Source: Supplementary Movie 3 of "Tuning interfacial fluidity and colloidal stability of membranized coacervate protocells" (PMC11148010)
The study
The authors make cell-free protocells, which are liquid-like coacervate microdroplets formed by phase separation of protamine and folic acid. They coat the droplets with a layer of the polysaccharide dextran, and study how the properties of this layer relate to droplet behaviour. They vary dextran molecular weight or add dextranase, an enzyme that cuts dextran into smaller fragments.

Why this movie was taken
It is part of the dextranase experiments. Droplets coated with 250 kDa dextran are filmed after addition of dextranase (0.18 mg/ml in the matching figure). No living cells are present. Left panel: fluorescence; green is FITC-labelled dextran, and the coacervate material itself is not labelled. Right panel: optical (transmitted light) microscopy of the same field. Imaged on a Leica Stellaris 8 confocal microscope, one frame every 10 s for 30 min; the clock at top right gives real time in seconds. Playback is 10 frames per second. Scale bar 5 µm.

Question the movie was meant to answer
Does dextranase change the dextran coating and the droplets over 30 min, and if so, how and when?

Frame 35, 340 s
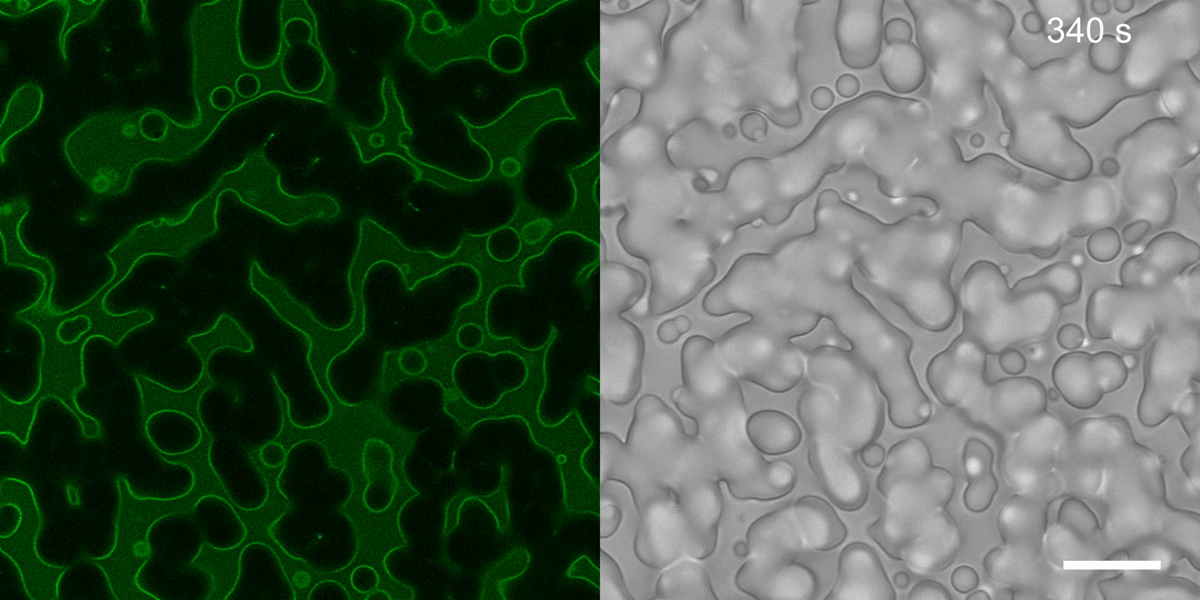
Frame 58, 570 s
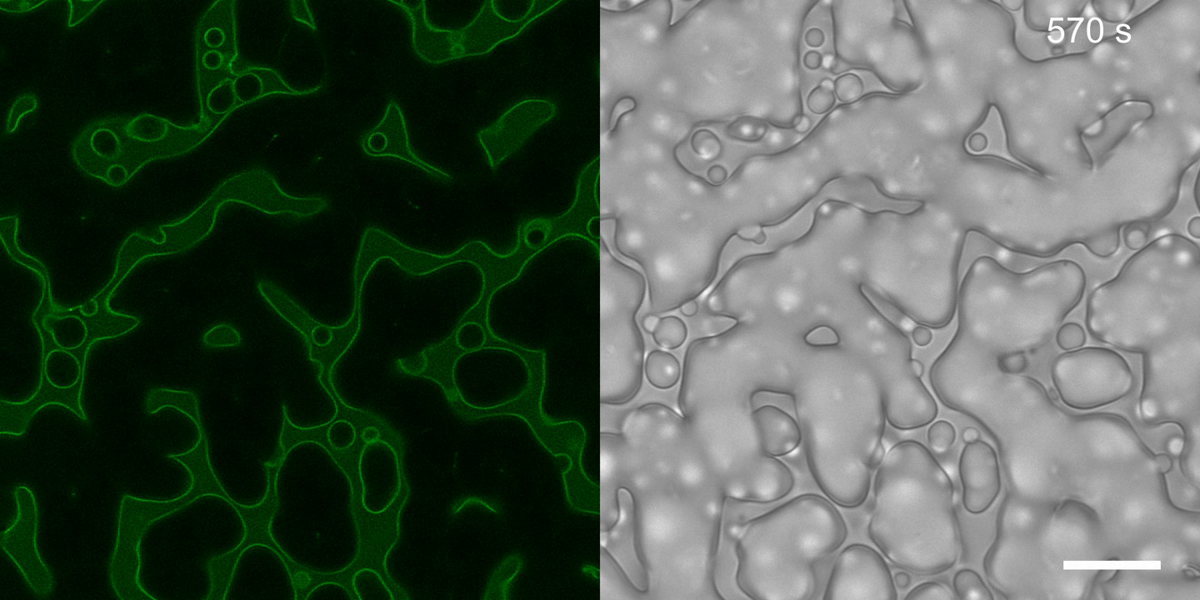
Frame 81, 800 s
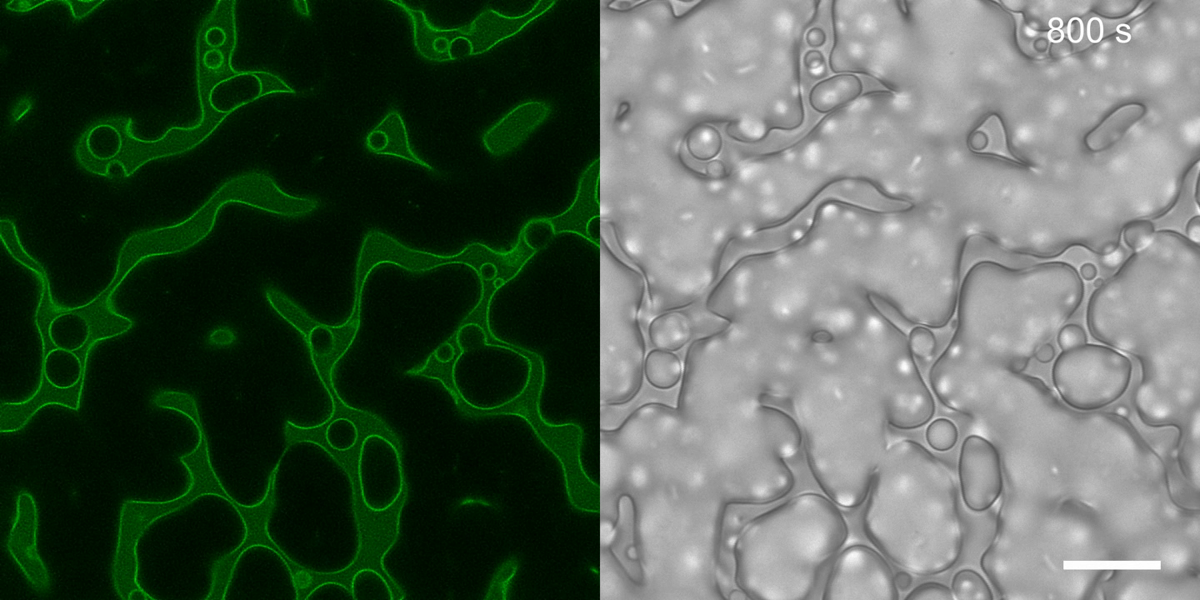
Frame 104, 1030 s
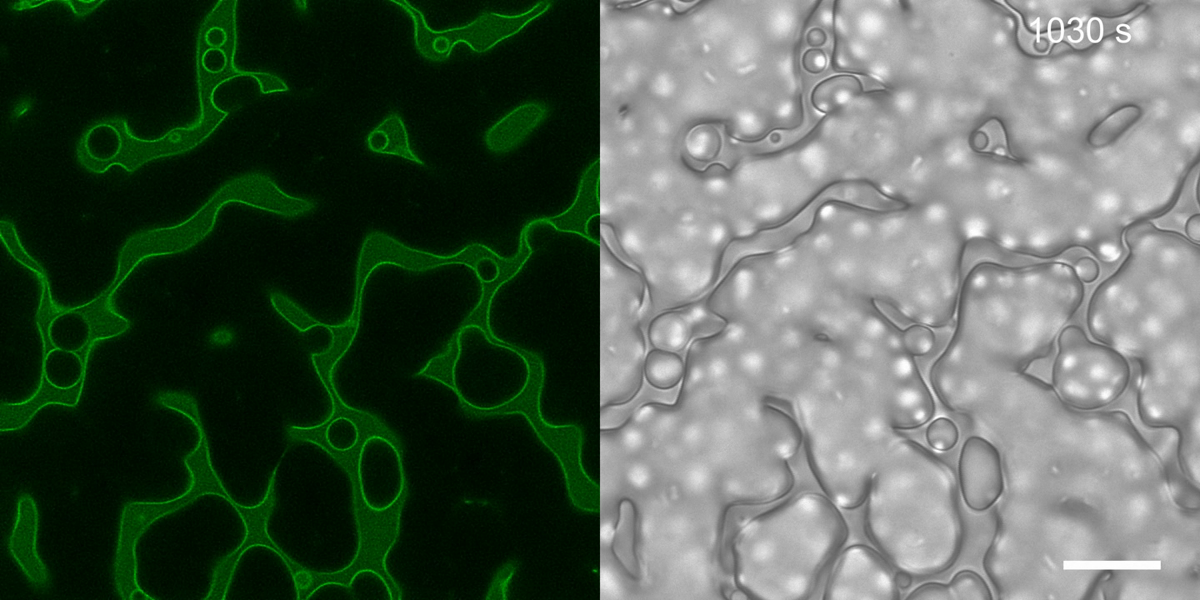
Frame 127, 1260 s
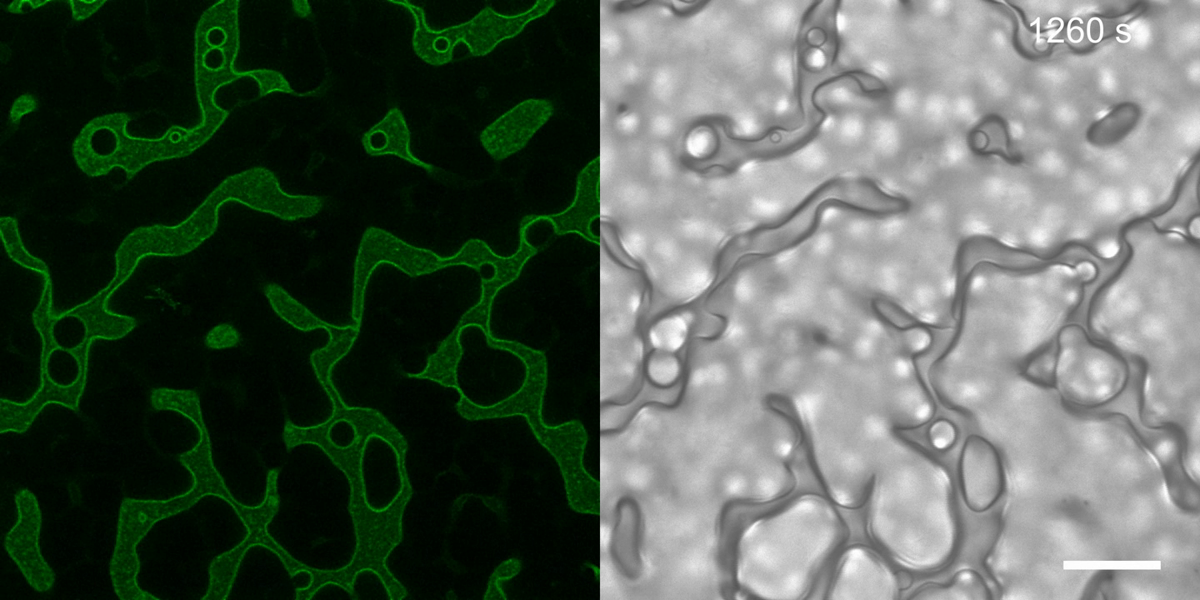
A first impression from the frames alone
A second population of small bodies collects on or in the merged layer and is not absorbed. Frames: bright spots become more numerous over the merged layer (about 90 to about 210 in the notes), many hold position for minutes, and late ones look larger and brighter. No matching label appears in the fluorescence plane. Two readings differ strongly: late droplets resting on a coated coacervate surface without fusing, or fluid vacuoles forming inside the coacervate. Known droplets in channels look bright under the same light, which favours droplets, but focus affects this. If droplets, the upper surface still protects against fusion while the layer near the glass lost protection within minutes. If vacuoles, the coacervate is expelling water or changing composition.

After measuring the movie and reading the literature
Late droplets probably settle on merged layer
After an enzyme thins their coating, droplets on the glass merge within minutes, while bright round bodies, probably more droplets settling from above, collect over the merged layer and most stay distinct for 10 minutes or longer; part of their apparent growth is a focus change.

The test that would settle this, a z-stack with labelled coacervate, cannot be run here. What follows is the best reading of one two-dimensional movie.

When dextranase thins the dextran coat, droplets packed on the glass merge within about five minutes into a layer cut by aqueous channels. The first reader noticed bright spots over this layer that multiply and are not absorbed.

The spots are real, but the description needs trimming. Loose counts grow with the layer while density does not; only clearly bright spots become denser, 215 to 414 per 1000 um2. Many sites persist: 73 of 98 strong spots at frame 81 stay occupied for 1000 s, against 30% of random points, though a site can be refilled. Some spots are lost: 82 of 288 track ends show a clear drop, 17 to background. The "larger, brighter" look is partly optical: contrast doubles but half-width grows only from 8 to 9 px as the field defocuses.

What are they? The movie contains an imperfect optical calibration. All 3 closed pockets of FITC-filled fluid are darker than the layer at four times; most isolated coacervate droplets are brighter (5 of 7, 5 of 7, 4 of 6, 4 of 5), with exceptions. The spots have the droplet sign. In 2 inspected cases spots also arrive on isolated channel droplets, and Movies 1 and 2 show droplets accumulating at the glass through 20 minutes. Late settling is the best reading, about 75%. Against it, most new tracks lack a sharp arrival step, and no dextran rim is seen at spots. Unflattened bumps probably explain many early spots; vacuoles are unlikely but not excluded.

Why not fuse promptly? Slow fusion is seen directly in only one pair, in contact for over 1000 s with a thinning film between them. The authors' own curve keeps the coat near 0.25 um until about 24 minutes (Supp. Fig. 6), so slow fusion of late, still-coated droplets is unsurprising. Whether a landing contact resists fusion more than a packed one is untested: late arrivals differ in age, size and crowding, and slow film drainage would also suffice.

The paper shows the spots in Fig. 3b at 30 minutes without comment; the text and supplements I read do not explain them. Coat-delayed fusion is its own theme; the nearest other paper opened, PMC9097475, concerns triggered uptake on contact. Enzyme-made vacuoles (PMC10275875) need digestion of the droplet itself. What is left is a modest, ordinary case, and a caution that in-plane images can miss bodies above the plane.

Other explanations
SURFACE BUMPS of incompletely flattened layer (about 13% as main cause; probably the main cause before about frame 60). For: broad bright patches at frame 35; some spots widen and fade; many births are gradual. Against: later compact spots appear where the layer was smooth, also on isolated droplets.
VACUOLES (about 8%). For: known in enzyme-treated DNA droplets (PMC10275875); gradual rises fit growth in place; no dextran rim. Against: polarity opposite to 3 of 3 aqueous pockets; sudden arrivals. Dextranase cuts the coat, not the protamine/folate scaffold (established knowledge).
FOCUS DRIFT ALONE (about 4%). Explains part of the brightening: spot contrast correlates with edge darkness (rho 0.78) and pocket darkness (0.70), but only weakly with two channel droplets (-0.07, 0.36), and 10-frame changes do not agree. It cannot explain spots appearing within one or two frames beside unchanged neighbours.
SUSPENDED, NOT IN CONTACT. Unlikely for spots that hold position, but height was not measured. The displacement analysis is dominated by localisation error.

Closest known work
Nearest: PMC11148010 (source, opened). Same images; coat-delayed fusion stated and coat thickness plotted. Left as new: only that late bodies collect over the merged layer, and for how long.
PMC9097475 (opened, passages): nanoparticle-caged coacervates; a coat keeps droplets apart, triggered removal allows uptake on contact, guests coalesce slowly. Differs: engulfment of guests, not settling on a merged layer.
PMC9910039 (opened, passages): review; uncoated coacervates coalesce to a bulk phase over minutes to hours, membranes prevent it.
PMC10275875 (opened, passages): enzyme-driven vacuoles in DNA droplets that sediment to glass; there the enzyme cuts the droplet material itself.
PMC11140758 (search abstract only, not opened): coalescence times of single oil drops falling on a flat interface of the same oil; similar geometry.

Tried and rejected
Step-arrival counting in layer versus channels: rejected; it missed the visible positive control (channel droplet at frame 76) and gave implausible layer rates, so equal arrival over layer and channels is untested.
Displacement as a droplet/vacuole test: not decisive.
Lockstep focus test: shared slow trend only.
Negative filter peaks rose 12 to 187, which looked like dark bodies; by absolute threshold 21 to 45, so many are probably side-lobes, but a real rise in dark spots is not excluded.
Late diameter of droplet (66,336), 44 px, is two touching droplets joined by the threshold.
Object counts in Movies 1 and 2 fall because touching objects join; only cover used.

